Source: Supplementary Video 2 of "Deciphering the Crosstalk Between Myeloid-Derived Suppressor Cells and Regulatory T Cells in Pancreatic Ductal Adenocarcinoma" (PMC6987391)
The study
The authors implant Panc02 pancreatic carcinoma cells into the pancreas of C57BL/6 mice, characterise the MDSCs and Tregs that are present, and test whether and how these two cell types affect each other.

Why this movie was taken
It is one of two example films from live imaging of purified cells. CD4+CD25+ cells (Tregs), from spleen or tumour of tumour-bearing mice (which source is not stated for this film), were loaded with a green cell tracker and placed with unlabelled tumour MDSCs at a 1/2 ratio in a serum-coated chambered coverglass. Inverted microscope, x40 objective, controlled temperature and CO2. The methods give one image every 20 min for 10 h, but the file has 121 frames, so the real interval is uncertain. The two frames seen are single-panel greyscale, with no visible green, clock, labels or scale bar; which objects are Tregs or MDSCs is not marked.

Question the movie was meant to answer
How do the cells in the co-culture behave relative to one another over time, and do any come into contact and, if so, for how long?

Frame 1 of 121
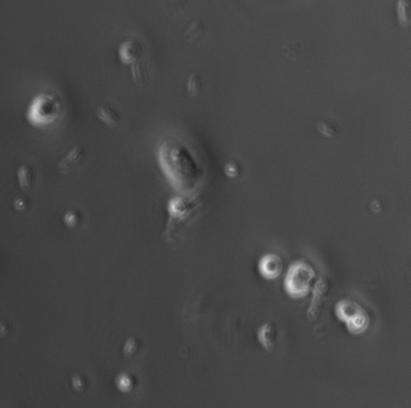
Two immunosuppressive populations share this chamber: Tregs, which are CD4+CD25+ T cells, and MDSCs, immature myeloid cells taken from a pancreatic tumour. From other work, MDSCs restrain T cells through arginase, nitric oxide, reactive oxygen species and ligands such as PD-L1, and can promote Treg induction; Tregs in turn act through CTLA-4, IL-10 and TGF-β. Several of these signals need membrane contact or act over short range, so whether the cells meet, and for how long, bears on how they could influence each other. Purifying them removes stroma and tumour cells, leaving their own motility and adhesion to determine encounters on the serum-coated glass.

At the start the cells are sparse and mixed in form. Several are rounded and refractile, as weakly spread leukocytes are. One large, elongated cell with a granular interior abuts a smaller cell that extends a thin process away from it, possibly a trailing uropod or a retraction fibre. Elsewhere two rounded cells lie close together, and another two form a tight doublet. The smaller bodies may be residual red cells or fragments. The large cell is plausibly myeloid and its partner perhaps a lymphocyte, but no tracker signal confirms this, and one frame cannot separate stable adhesion from chance proximity.

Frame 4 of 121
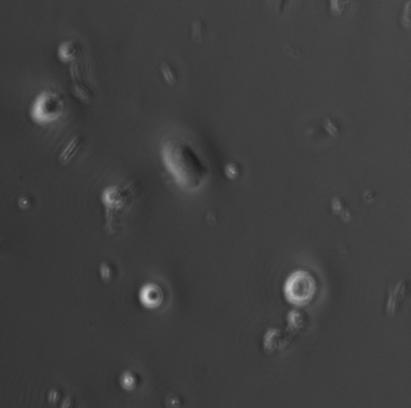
The cell contacts are proving unequal: two have broken while another persists. The smaller cell abutting the large elongated cell stays linked by a thin strand at first, then detaches and moves several of its own body widths away, so that contact was brief. The round cell that lay against or very near the large round cell also leaves it, widening its gap in every frame. The large elongated cell barely moves, probably because it is firmly spread on the serum-coated glass; its granular interior looks smoother by frame 4, which could be early damage or only a change of focus. By contrast, a small tailed cell stays touching or nearly touching the large round cell throughout, shifting around its edge and then also coming up against a third cell. Adhesion receptors could hold such a pair, but none is visible here.

Not all movement is crawling. The departing round cell travels far without polarising, and two tailed cells shift the same way, so drift in the medium may contribute. The detached cell's process does not point back along its path, which weakens my trailing-uropod reading. The original tight doublet is no longer present, but its cells cannot be followed reliably.

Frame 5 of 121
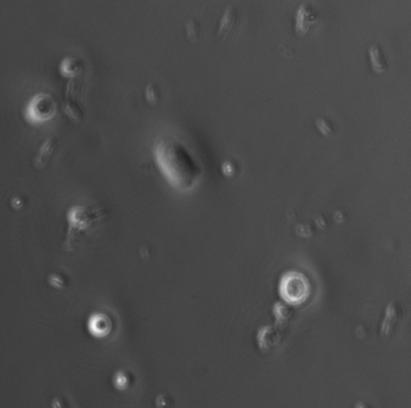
Contact in this culture now seems to depend largely on which cells are anchored. The large elongated cell, the big round cells and several smaller ones keep their spacing (their slight common shift is the field moving), so they are probably adhered to the serum-coated glass. Loose cells are carried past them. The detached tailed cell, the unpolarised round cell and smaller bodies all travel in much the same direction, away from the elongated cell. The tailed cell keeps its shape and process orientation, as expected if fluid carries it rather than actin-driven crawling. This strengthens the drift explanation, and the earlier break need not have been active disengagement.

The trio behaves differently. Its small middle cell moves around the edge of the large round cell and sits closer against it, while also touching or nearly touching the third cell. It resists the drift yet remains mobile, suggesting flexible adhesion to a neighbour or the glass. Whether this is a Treg–MDSC contact remains unknown without the tracker.

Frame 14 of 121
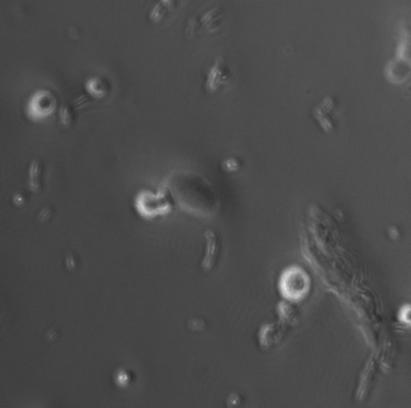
Active migration now brings about an encounter that drift alone cannot explain. A bright, deforming cell enters the field, sweeps past the large elongated cell, then turns back and meets it. Its shape changes from ring-like to notched, and its reversal runs against the general leftward drift, so actin-driven crawling is likely. On arrival its open side and a short extension face the larger cell, suggesting a membrane contact, although it is too new to call stable or to identify as Treg–MDSC.

The elongated cell holds its place until that approach, then shifts abruptly and becomes rounder and fainter while its neighbours stay sharp. It may have been pushed, lost part of its grip or begun spreading, so its adhesion was less firm than I suggested.

The trio persists, making it the longest-lasting association so far. Near the other large round cell, a small cell swings around its thin strands, as though tethered. A broad, ruffled sheet also arrives, probably debris or cell remnants given its size and sudden appearance.

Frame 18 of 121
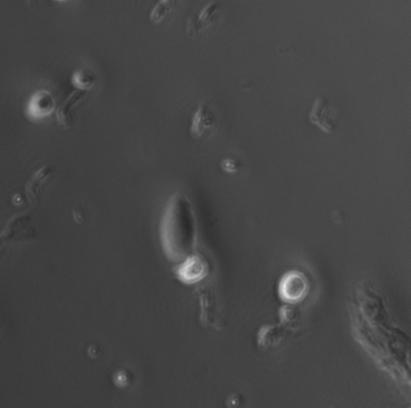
The bright, deforming cell and the large oval cell now behave as a joined pair. They stay in contact or near contact as both shift, and the bright cell changes from ring-like to angular to compact while passing from one side of its partner, beneath it, to one end. The oval cell turns and narrows at the same time, so the bright cell could be crawling over its surface, pulling it round, or both. Persistent membrane adhesion is likely, though fluid could also turn a loosely held pair.

This corrects my spreading idea: a cell that turns this freely is not firmly spread on the glass. Its smooth, pale outline suggests that it sits partly above focus or has swollen, perhaps because it is damaged. The bright cell keeps its size and refractility throughout, so it gives no sign of being injured by the contact.

The trio also persists, and the small cell near the other large round cell shifts while staying linked to a thin strand, supporting tethering. None of these contacts can yet be assigned to a Treg and an MDSC.

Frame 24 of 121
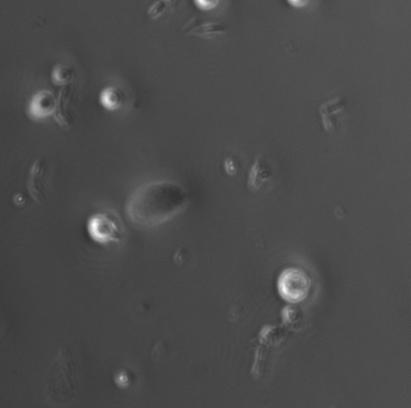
The bright, deforming cell breaks off contact, loops away from the large oval body, then returns to lie beside its broad end. While apart it changes repeatedly from elongated to pointed, lobed and round, and it moves about one cell diameter per frame. On return it bears small projections facing the oval body, so cortical actin is probably remodelling as it crawls. This corrects my joined-pair reading: open contact is intermittent.

The oval body nevertheless keeps turning across the gap, with its broad end roughly facing the circling cell. A fine membrane tether could explain this coupling, but none is visible and local flow could turn both.

Elsewhere, the small middle cell of the trio briefly pulls away from the large round cell and then regains contact, while a drifting rod-like body lodges against the cluster's free end. A tailed cell brushes past a smaller one and separates. So encounters range from passing touches to longer, flexible associations, with Treg and MDSC identities still unresolved.

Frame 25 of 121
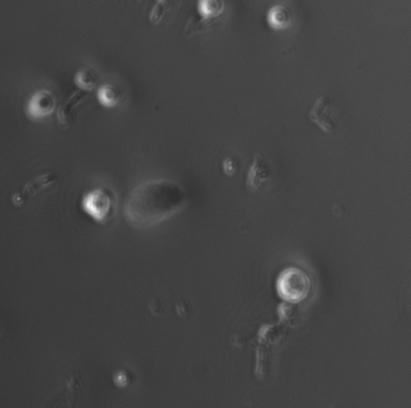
The tethered small cell near the upper large round cell now exchanges neighbours by pivoting. Its thin strand stays anchored at the far end, beside the large round cell, while the cell body swings away and comes up against, or very near, a second round cell. The strand is therefore probably a flexible process or retraction fibre stuck to the glass, letting the cell sample neighbours within its reach. Brownian motion or flow could swing it as well as active motility. A faint elongated body nearby also swings, bringing one end close to a small round one.

The bright cell moves along the oval body's broad end and sharpens from round with small projections to a single pointed corner, consistent with cortical remodelling during crawling. The oval body barely turns in response, which weakens my idea of a tether coupling them; a narrow gap seems to remain.

The trio and its lodged rod persist with only small shifts, so its adhesion outlasts these brief encounters. Treg and MDSC identities remain unknown.

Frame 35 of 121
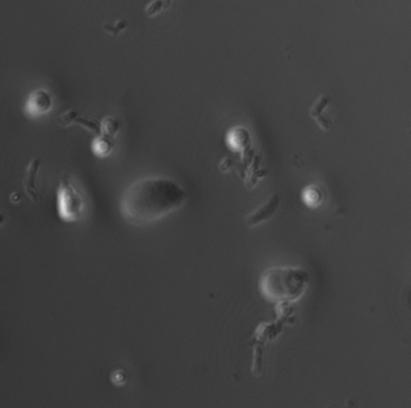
The large round cell of the trio is probably dying by membrane ballooning. It stays a bright, refractile sphere until frame 32, bulges to one side by 33, and is now a pale, smooth-edged sac, its peak brightness roughly halved, with granular contents pushed to the opposite side. Neighbours remain sharp, so focus does not explain it. Swelling of this kind typically follows loss of membrane or volume control, as in necroptosis or secondary necrosis after apoptosis; in other work pyroptotic cells swell little (PMC5752838). A large bleb on a living cell is still possible. Its small neighbour briefly pulled away and then touched it again as the bulge appeared, but that does not show killing.

The large oval body changed similarly, so it is probably itself a swollen dead cell. The bright cell has crawled off, looped near the tethered cell without touching it, and met the free end of a swinging elongated body at frame 31 before moving away.

The tethered cell and its round neighbour stay together from 26 onward as a persistent doublet. Other encounters differ: one incoming round cell, already trailing rod-like bodies from frame 28, lodges against an irregular cluster at 34, while another touches a V-shaped body at 30–32 and moves on.

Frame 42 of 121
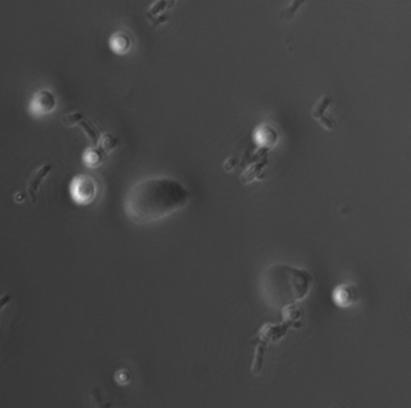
The bright cell probably alternates between a spreading, ruffling state and a rounded one as its actin cortex remodels. It travels back alongside the oval body, throwing out a curved process, then broad folded sheets, and comes up against or very near the tethered doublet by frame 40. It then contracts to a compact body with one small projection and finally a smooth sphere, with a narrow gap to the doublet. The rounding could be a pause in crawling, weaker adhesion or early damage. The doublet swings toward it about its anchored strand and stays joined, so no partner exchange follows.

The trio's ballooning cell swells further and fades, its granular contents confined to one side. It increasingly resembles the oval body, strengthening the lytic-death reading, yet its small neighbour remains attached.

A rod-like body brushes that sac and departs. An unpolarised round cell passes without clear contact, probably carried by flow, while another keeps its hold on the irregular cluster as it shifts along its end.

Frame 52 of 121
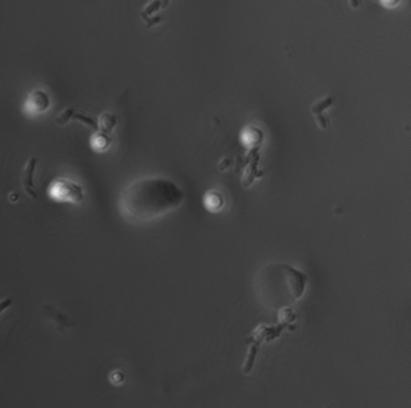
The bright cell is still alive and remodelling, so its rounding looks like a pause, and my early-damage alternative is now less likely. From a smooth sphere it flattens abruptly into a straight-edged wedge by frame 44, ruffles at 45, then contracts and pushes out blunt projections on different sides. Actin is probably driving this, but without a lasting front the cell moves little. The doublet swings away about its anchored strand and stays joined, widening the gap between them.

Two unpolarised round cells travel in broadly the same direction until about frame 47, one leaving the field, which again suggests flow. The other slows beside the small body next to the irregular cluster at frames 49–50, touching or nearly touching it, then moves on, so any adhesion was brief. The cluster's own round cell keeps its hold.

The ballooned cell's sac fades further, its contents pressed into a crescent, while its small neighbour remains attached. That contact may therefore be passive adhesion to a dying cell rather than active signalling.

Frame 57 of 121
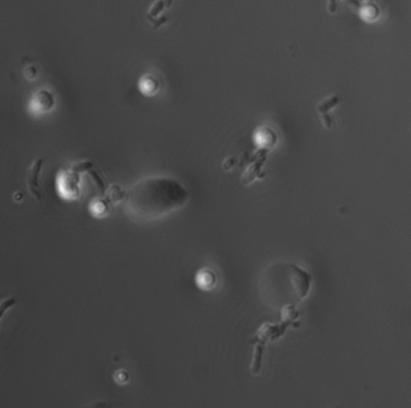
The tethered doublet has come loose and become a bridge between the bright, motile cell and the oval body, which is probably dead. Its whole assembly, including the strand's far end, leaves the upper large round cell, so my fixed-anchor reading no longer holds. The strand now looks like two hinged rods resembling the free V-shaped bodies; edge-on red cells or bacteria are possible, rather than a cell process.

The doublet is already moving before contact, in the same general direction as two drifting round cells, so flow probably helps bring it in. The bright cell extends a process at frame 53, then spreads toward the doublet and touches or nearly touches it at 54. By 55 it contracts while the doublet's pale member comes up against the oval body. The bright cell then folds into a crescent beside the rods' far end, suggesting actin-driven probing and adhesion, perhaps attempted engulfment, but no uptake is visible.

The trio and its ballooned cell barely change, so that attachment persists. Treg and MDSC identities remain unresolved.

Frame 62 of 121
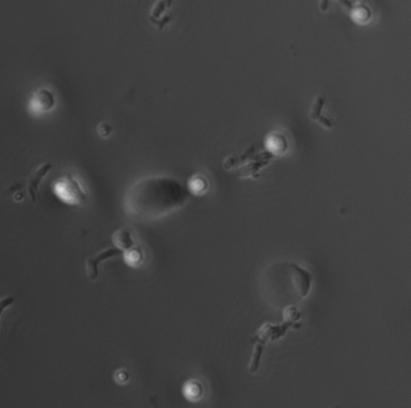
The bright cell fails to hold or engulf the rods. It keeps contact with their end through about frame 60 while changing from a crescent to a lobed, then angular body, so its cortex is still remodelling. The doublet's pale member parts from the oval body first; by frame 61 the bright cell has lost the rods too, and doublet and rods swing away as one unit. Adhesion within that unit outlasts either outside contact, and last note's bridge was temporary.

A round, unpolarised cell meanwhile reaches the oval body's narrow end and stays against or very near it in frames 61–62, too briefly to call stable. Another steps toward the trio's chain around 59, then sidesteps back without clear contact and moves on. These two cells and the freed doublet all progress across the field in broadly the same direction, which still favours slow flow in the medium; Brownian motion probably adds the sidesteps.

The irregular cluster pivots and comes up against its small neighbour, still holding its round cell. The trio and ballooned cell barely change, and identities remain unresolved.

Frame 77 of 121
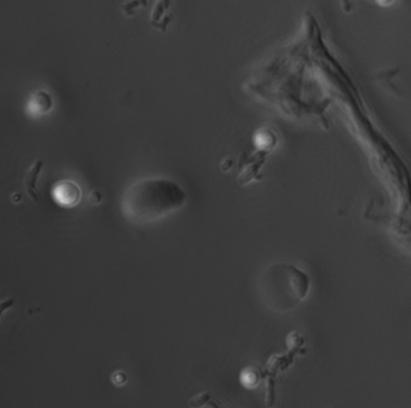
The trio's long attachment to its ballooned, probably dead cell finally breaks. The small cell still touches or nearly touches the sac through about frame 74, separates at 75, and by 77 sits clearly apart but still linked to its chain of smaller bodies. Adhesion within the chain is therefore stronger than its grip on the dying membrane. The break coincides with incoming cells reaching the chain, so a tug or local flow is likelier than active release.

Those arrivals are the tethered doublet with its rods and the round cell that had touched the oval body, which leaves by frame 65. Both drift the same way without polarising, and the round cell stays against or very near the doublet's pale member from about 69 to 75. By 77 it is against the chain while the doublet and rods have moved off, probably by passive transport.

The bright cell stays spherical from frame 64 without visible ruffling, so its actin remodelling has paused for longer; early damage becomes possible again. A small drifting body rests against or beside it at 66–67 and returns at 77, visiting the oval body's edge at 70–72 between, yet the bright cell extends nothing toward it, unlike its response to the rods. A huge folded strand, probably debris, drifts in. Treg–MDSC contact remains unproven.

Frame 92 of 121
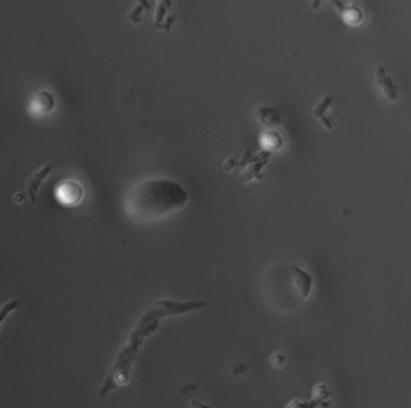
The chain's latest contact was only brief: the round cell against it at frame 77 is gone by 78. The chain itself, with the trio's former small cell still at its tip, slides away from the ballooned cell and then hovers at the field edge. That cell's detachment from its probably dead partner therefore lasts. The small body that visited the bright cell leaves it after 78, drifts the same way and reaches the chain's neighbourhood by 86.

Anchored cells now stand out against passive traffic. A flexible ribbon, probably debris, appears by frame 86, sweeps over the upper large round cell and between the bright cell and oval body, then overlies a small round cell at 92, without visibly displacing any of them. The bright cell remains a smooth, refractile sphere: its motility has stopped, but it shows no ballooning. The oval body holds its angle too, so it may now be adhered.

The irregular cluster swings against its small neighbour around 87–89 and partly back, keeping its round cell. A granular body reaches that cell's opposite side at 92, too recently to call adhesion. Treg and MDSC identities remain unresolved.

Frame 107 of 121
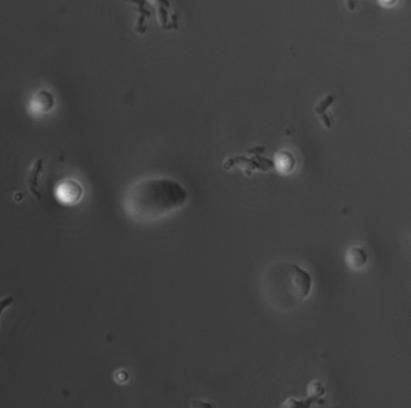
The irregular cluster keeps its grip on its round cell while two visitors come and go. The granular body that touched that cell at frame 92 is clear of it by 93, so it never adhered. A second round cell then enters, presses against or overlies the attached cell at 102, slips round to its far side by 104 and is clear by 105, staying round with no visible protrusion. Passive transport probably carries it, though crawling is not excluded. The attached cell swings about the cluster and partly back; its swing begins at 101, when a narrow gap still separates it from the visitor, so local flow moving both is likelier than a push alone. The cluster, not its round cell, is therefore probably the anchor, contrary to what I implied earlier.

The ribbon slides off the small round cell without dislodging it, brushes the chain at 97 and is gone by 99. The bright cell remains a still, intact sphere, even when the tip of the swinging elongated body beside it reaches its edge at 93 and 100, so its loss of motility looks lasting, from quiescence or early damage. The oval and ballooned bodies hold steady. No contact can be assigned to a Treg and an MDSC.

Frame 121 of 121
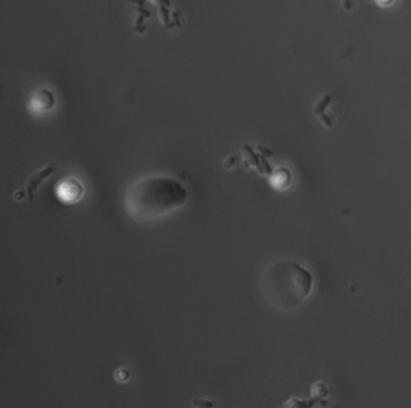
The irregular cluster and its round cell turn as a joined unit, so their adhesion outlasts the cluster's grip on its small neighbour. Between frames 109 and 112 the rods tilt and the round cell swings with them, while the small body stays behind across a new gap; the pair then holds that angle to the end. Since both ends move, the attachment to the glass probably lies within the cluster, which refines my view that the whole cluster is the anchor. The late visitor drifts past the ballooned cell and is gone by 114 without touching it, so it makes no further lasting contact.

The elongated body beside the bright cell swings back and forth about its lower end, suggesting tethered Brownian motion or flow. The bright cell stays spherical without visible protrusions, and both swollen bodies barely change. The film therefore ends with a few durable attachments among many brief, largely passive encounters, and without the tracker none can be called a Treg–MDSC contact.

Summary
Purified immune cells in this chamber meet by crawling, passive transport and adhesion. Times are frame numbers; if 121 frames span 10 h, each step is about 5 min, but this is unconfirmed. Loose, unpolarised cells drift past anchored ones, often in a shared direction, so most touches are brief. One bright cell is different: after entering around frame 7 it crawls, ruffles and reshapes, probably through actin. It meets the oval body, then probes a rod-bearing doublet at 54–60 without keeping it. It moves about one cell diameter per frame at 13–26 and about a fifth of one at 34–63, mostly ruffling in place by then. From 64 it is spherical and nearly still.

Two cells become pale swollen sacs, probably by lytic or late apoptotic death. The large oval cell pales and rounds abruptly at 13–14, as the bright cell reaches it, and the trio's round cell balloons at 32–35, its contents later confined to a crescent. A small cell keeps mostly continuous contact with the latter until about 74, then leaves with its chain. The irregular cluster holds one round cell from 34 to the end, turning with it at 109–112.

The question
The movie answers partly for unidentified cells, and not for Tregs and MDSCs. Cells do come into contact or near contact, and durations differ greatly. Brief encounters last a few frames, such as the round cell at the oval body (61–62, gone by 65) and the visitor at the cluster (102–104). The bright cell touches the oval body at 14–18, leaves, and returns to within a narrow gap at 24–25. Longer associations are the small cell with the trio's round cell (1 to about 74, with short breaks at 21 and 32), the doublet (25 to about 76, when it leaves the field) and the cluster with its round cell (34 to 121). Several involve probable dead cells, debris or rod-like bodies. Without visible tracker, none shows Treg–MDSC contact, signalling or suppression.

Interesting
First, the trio's round cell balloons within about three frames while a small cell stays near or touching it. This could be spontaneous lytic death, stress after purification, or contact-dependent killing. I am fairly confident of the swelling, less of death, and have no evidence for killing. Marked swelling would fit necroptosis or secondary necrosis better than pyroptosis, in which cells swell little (PMC5752838). Propidium iodide, annexin V and a caspase reporter, with isolated-cell controls, would test this.

Second, the bright cell loses motility in stages and stays intact to frame 121. Its crawling had already declined before it met the rods; only its ruffling stops just after losing them, so the rods need not be the cause. Afterwards small bodies reach its edge without any visible response. The arrest is clear; its cause (quiescence, weaker adhesion, early damage or phototoxicity) is not. An actin reporter, calcium and viability dyes, and a reduced-light control would separate these.

Third, rod-like and hinged bodies persist, and some round cells arrive already carrying them. They may be edge-on red cells, bacteria or fragments; I am unsure. If they are contaminants, cell-sized aggregates could be mistaken for immune contacts, or bacteria could activate myeloid cells. Ter119 and DNA staining, plus culture, would identify them.

